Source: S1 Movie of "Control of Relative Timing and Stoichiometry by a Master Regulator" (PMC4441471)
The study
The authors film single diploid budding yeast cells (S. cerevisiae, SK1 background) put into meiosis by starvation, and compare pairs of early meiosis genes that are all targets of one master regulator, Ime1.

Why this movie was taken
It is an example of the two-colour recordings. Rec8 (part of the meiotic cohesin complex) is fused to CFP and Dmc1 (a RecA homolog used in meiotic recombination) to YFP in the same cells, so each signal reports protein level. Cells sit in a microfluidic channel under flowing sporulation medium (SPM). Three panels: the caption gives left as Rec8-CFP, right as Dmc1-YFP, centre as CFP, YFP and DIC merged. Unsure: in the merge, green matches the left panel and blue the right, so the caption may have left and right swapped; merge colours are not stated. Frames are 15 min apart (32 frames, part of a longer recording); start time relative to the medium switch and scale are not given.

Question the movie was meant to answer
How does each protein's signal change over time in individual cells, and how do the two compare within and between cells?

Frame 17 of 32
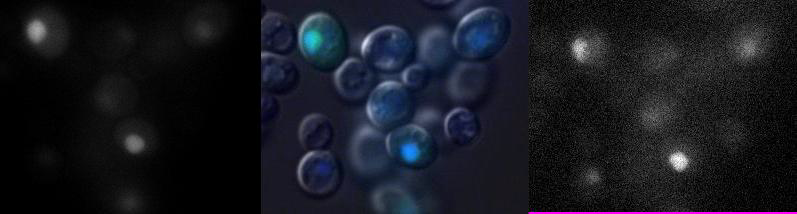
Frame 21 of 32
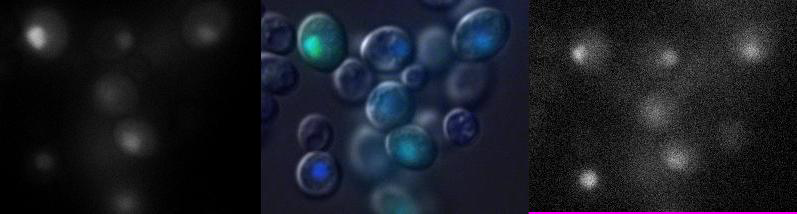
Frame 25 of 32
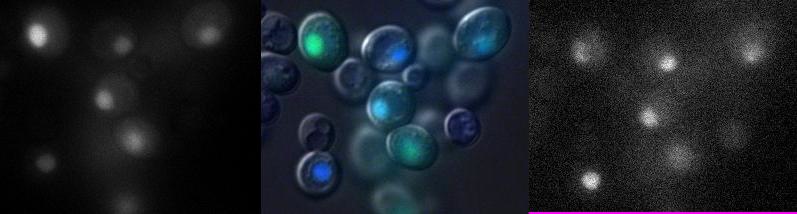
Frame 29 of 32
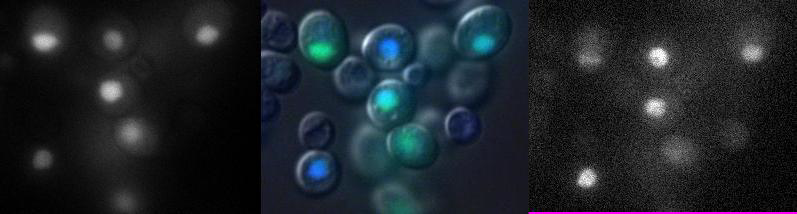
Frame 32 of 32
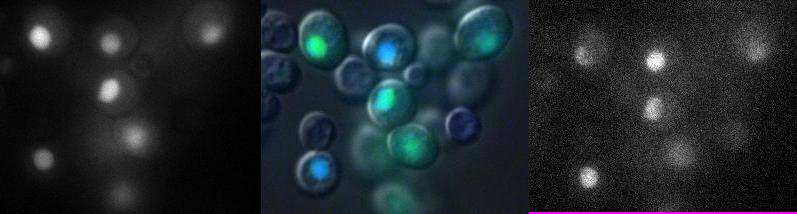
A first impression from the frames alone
Nuclear Rec8 falls in the leader before any visible nuclear division, while Dmc1 keeps rising. Seen: the leader's Rec8 nucleus is bright through about frame 21. It then becomes weak and patchy, barely above its own cell-body haze, while its Dmc1 nucleus stays compact and bright. Rec8 stays bright in the mother over the same exposures, so shared bleaching does not explain the loss. Established: bulk Rec8 cleavage occurs at anaphase I, but cleavage-independent Rec8 release in late prophase is known in yeast. Inference: this may be prophase release or turnover followed in one living cell. The remaining cell-body haze could be released Rec8-CFP, a cleaved CFP tag, autofluorescence or bleed-through.

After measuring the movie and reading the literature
Rec8 signal drops while Dmc1 stays high
In one of six tracked yeast cells entering meiosis, and less securely in a second, the nuclear glow of the cohesin protein Rec8 falls by about a third while Dmc1 in the same undivided nucleus does not, and the movie cannot tell real protein loss from fading of the dye once Rec8 production slows.

The tests that would settle the cause (CFP bleaching rate, z-stacks, raw tracks, release or cleavage mutants) cannot be run on this movie. What follows is one clear cell in six.

Rec8 holds sister chromatids together in meiosis; most leaves at the first division. The first reader saw it fade in the earliest cell while the nucleus was undivided and Dmc1 rising, and suggested prophase release.

Panel identity came first. The cleaner left panel is green in the merge, the noisy right one blue. The paper's colours, kinetics and remark on contrast make the right panel Rec8-CFP, as the reader assumed; the caption is swapped.

The leader's fall is measurable. Nuclear Rec8 goes from 91 to 60 (-35%), mostly at frames 20-23, then holds, while Dmc1 in the same masks goes from 105 to 131 at unchanged sharpness. It survives 24 choices of offset and mask. No division is seen, though there is no DNA marker. The nucleus stays well above its haze, contrary to the description, and its patchiness predates the fall. The far oval cell falls 38% in frames matched for sharpness, but focus is unstable there. The lower cell's abrupt loss hits both proteins and is mainly focus. The mother, centre-top and mid cells show no clear fall, the first two partly clipped.

The reader dismissed bleaching because the mother stays bright. That does not follow: the mother was accumulating Rec8 until late. A shared loss rate with variable synthesis fits four cells, if the leader's synthesis nearly stops and then restarts. The authors exposed CFP for 1-2 s and corrected their plots for bleaching. Against bleaching alone, the step-then-flat shape beats steady decay, P 0.007-0.045; whole-cell signal does not show the step clearly, and Rec8 rebounds at frame 31.

Prophase release fits poorly. Published release leaves full-length Rec8 in a soluble pool, which should spread signal rather than lower it across nucleus and cell. Haze gains no more than empty background, though a small gain would be missed.

The source paper reports the main pattern: Rec8 often stops accumulating while Dmc1 climbs (Fig 1b). None of its four figures shows a drop. The nearest published films show Rec8-GFP persisting in prophase arrest and vanishing when separase is activated early.

Conclusion: a real fall in CFP signal, most simply the end of Rec8 accumulation plus bleaching or ordinary turnover. The decisive check is the same strain at half the CFP dose, with z-stacks.

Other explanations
1. Focus or geometry: patchy Rec8 turning out of the single plane while Dmc1 fills the nucleus, about 15%. For: the 46 to 76 jump at frames 30-31; a step shape; no z-stack. Against: all ten late frames lie below all six early ones for every mask tried, and summed signal falls as much as the mean, also in widened masks.
2. Cleavage-independent prophase release (the reader's idea), about 8%. For: no division; known release of roughly half of Rec8. Against: released full-length Rec8 is recovered in the soluble fraction and Rec8 stays chromatin-bound in ndt80 arrest. Release alone should spread signal, not lower nuclear and whole-cell CFP; what remains is patchy. It would need export or degradation as well.
3. Separase cleavage, in prophase or at anaphase I, about 4%. For: Rec8-GFP disappears about 2 h after accumulating in ndt80 mnd2 cells. Against: no visible division in the 2.75 h after frame 21; about 65% of signal remains; no such mutation reported.
4. Energy transfer to YFP or bleed-through, about 3%. Against: at Dmc1 of about 130 the mid cell keeps Rec8 near 100. Bleed-through of Dmc1 into CFP would add to, not remove, the signal. The observed ratio of 0.33 caps it.
5. Display scaling, under 1%. Against: other nuclei brighten in the same frames.

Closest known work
Nearest: PMC2994640 (opened, passages). Live Rec8-GFP: most leaves chromatin with securin destruction and spindle pole separation; it persists in ndt80 prophase arrest; it disappears in prophase about 2 h after accumulating in ndt80 mnd2. Same: single living cells, Rec8 loss before division. Differs: mutant, separase-dependent, much more complete.

PMC6317811 (opened, passages): about half of full-length Rec8 leaves chromosomes in late prophase I via Wapl, DDK and Cdc5, without cleavage. Same: partial loss before division. Differs: fixed spreads and fractionation in cdc20 arrest; released protein remains as a soluble pool.

PMC13214519 (opened, passages): in ndt80 arrest about 91% of nuclear Rec8-FRB-GFP is mobile, and anchor-away removes 75%. Same: a removable and a stable pool. Differs: forced removal.

PMC6426077 (opened, passages): live Rec8-GFP at anaphase I, loss by cleavage.

PMC7145551 (abstract only): Rad61/Wapl releases Rec8 with Pds5.

Left as new: only a partial, abrupt nuclear Rec8 drop alongside a Dmc1 readout in a cell with no reported division mutation, n = 1 clear, cause open.

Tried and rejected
Defocus in the leader: rejected (sharpness and blur control); accepted for most of the lower cell's drop. Mask or registration error: rejected (24 combinations). Step chosen after the fact: tested with the search included; survives but weakly, P 0.007-0.045. Spread into the cytoplasm: no gain beyond background, low sensitivity. Patchiness as a late change: rejected. Mother as bleaching control: rejected. No duplicate adjacent frames; the left-panel colour flicker is early and near black.

